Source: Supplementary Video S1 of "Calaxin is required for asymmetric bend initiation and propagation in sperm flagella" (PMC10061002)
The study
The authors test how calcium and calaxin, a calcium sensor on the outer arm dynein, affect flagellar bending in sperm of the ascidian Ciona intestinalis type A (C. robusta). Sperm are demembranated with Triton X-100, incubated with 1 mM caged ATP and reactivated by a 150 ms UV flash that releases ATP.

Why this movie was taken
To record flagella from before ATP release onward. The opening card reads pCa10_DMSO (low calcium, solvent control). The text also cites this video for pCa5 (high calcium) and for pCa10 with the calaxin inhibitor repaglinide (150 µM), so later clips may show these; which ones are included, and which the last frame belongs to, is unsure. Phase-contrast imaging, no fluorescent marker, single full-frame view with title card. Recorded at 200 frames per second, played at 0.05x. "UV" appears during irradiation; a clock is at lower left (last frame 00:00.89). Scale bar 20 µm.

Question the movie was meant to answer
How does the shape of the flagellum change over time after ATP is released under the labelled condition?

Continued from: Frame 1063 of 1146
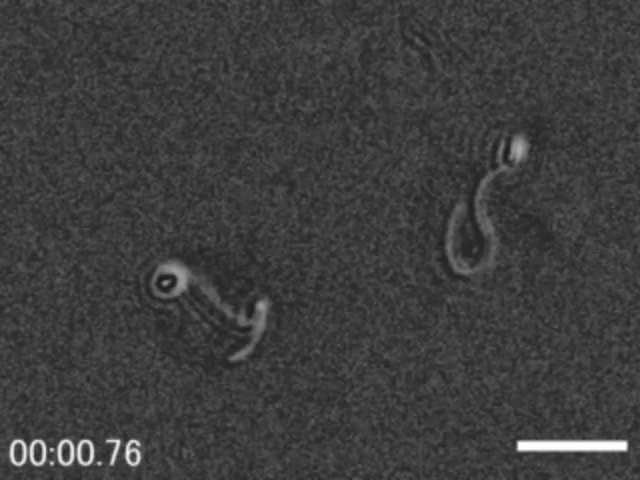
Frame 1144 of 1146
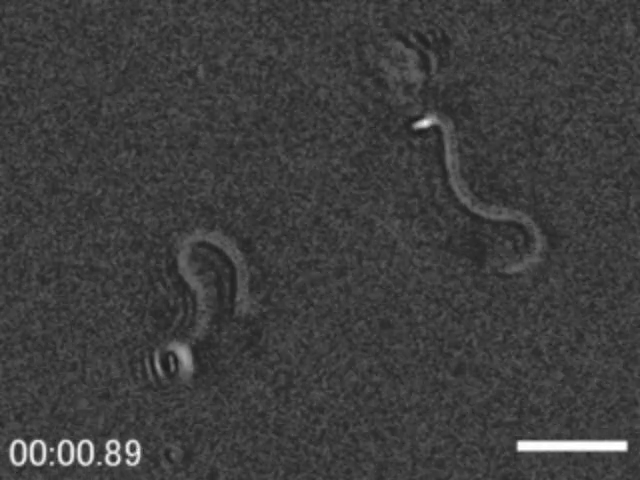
At high calcium, the dyneins are still driving a complete but unequal bend cycle. In the lower sperm, a hook of the resting-arc sign, near 180°, stands beside the head at 0.80 s, sits farther along behind a weaker reverse bend at 0.83 s and nears the tip at 0.85 s, and a new hook has replaced it by 0.87 s. The upper sperm runs the same sequence more slowly, its hook forming near 0.82 s and reaching the distal flagellum by 0.89 s. Each bend can be followed from exposure to exposure, so the beats, near 14 and 9 Hz, are real rates. They are close to the low-calcium cell's 13 Hz, so calcium has not strongly changed how often the dyneins switch in these cells.

Between matching shapes, the lower cell turns about 55° and the upper about 75° in the same sense, so each lopsided cycle adds a turn, while the heads travel roughly 15–17 µm.

Propagation and switching therefore survive calcium; mainly the balance of bending is altered. Calcium-bound calaxin restraining outer arm dynein fits this. But the movie ends in the solvent control, with no repaglinide clip included, so calaxin's own contribution is not tested here.

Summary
The sperm axoneme bends when dyneins slide neighbouring microtubule doublets and structural links resist that sliding. Here Triton let the bath set calcium, and UV-released ATP started the motors. Before release, flagella at both calcium levels held a still, one-sided arc of about 80–90°, probably stiffened by rigor dyneins.

At pCa10, UV was on by 0.15 s. About 0.1 s later the in-focus flagellum began a reverse bend beside the head, clear by 0.27 s and about 80° at 0.29 s. It ran tipward at roughly 0.6 mm/s while a bend of the original sign formed behind it. A 13 Hz beat followed to 0.75 s, with bends of about 120–145° (resting-arc sign) and 95–125° (opposite), and the path curved only gently, by up to about 10° per beat.

At pCa5, UV began at about 0.14 s. Bending started 70–100 ms later, and both in-focus sperm hooked beside the head in the resting-arc direction by 0.28 s. Large bends of that sign, about 160–240°, then alternated with weaker reverse bends and travelled tipward at about 9–14 Hz to the end at 0.89 s, turning the cells by roughly 30–100° per beat. Calcium-bound calaxin probably restrains outer arm dynein unequally, but its action was not seen directly.

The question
The movie answers this clearly for the two DMSO conditions, but only partly for the whole study. At low calcium, the resting arc gains a reverse bend (frame 268), then gives way to alternating, nearly balanced bends and a nearly straight path (frames 412 and 541). At high calcium, the same kind of arc (frame 604) first gains a like-signed hook (frame 775). Alternation and propagation follow, but large bends of that sign dominate and the sperm turn (frames 922, 1063 and 1144). Beat frequency is similar, so the balance of bending changes more than the rate.

One low-calcium and two high-calcium sperm, with partial defocus, limit the bend angles. Repaglinide appears only in the paper's companion movie. There, pCa10 sperm still beat with alternating bends at about 11 Hz. Two pCa5 sperm bend once after the flash, and by about 0.45 s show no propagating beat, one keeping a hook beside its head. That fits a calaxin role in sustaining asymmetric waves, as earlier work reported (PMC4415241), but those two cells start S-shaped and may be attached, so the comparison is weak.

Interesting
1. The first large bend opposed the resting arc at low calcium but matched it at high calcium. In the lower high-calcium sperm a reverse bend did come first, but it reached only 20–25° and faded as the hook advanced behind it; the upper sperm showed none clearly before its hook. Calcium may therefore cut the reverse bend short rather than choose a different dynein set. Confidence is moderate. Tracing curvature in many cells across calcium levels, with and without repaglinide, would separate these.

2. The resting arc was similar at both calcium levels, the large high-calcium bends shared its sign, and even the low-calcium beat was slightly biased that way. Axonemal structure may set the bend direction that calcium amplifies. In zebrafish sperm, calaxin's calcium binding mainly affected static basal curvature (PMC11178939), which may be related. Confidence is low to moderate. Resting curvature could be compared in rigor, with vanadate and ATP, and after outer arm extraction, with doublet orientation checked by electron microscopy.

3. The lower high-calcium sperm repeatedly defocused or looked foreshortened, perhaps because strong asymmetry adds twist or out-of-plane bending. Confidence is low, since tilt or surface contact could do this. High-speed three-dimensional tracking of cells away from the glass would test it.

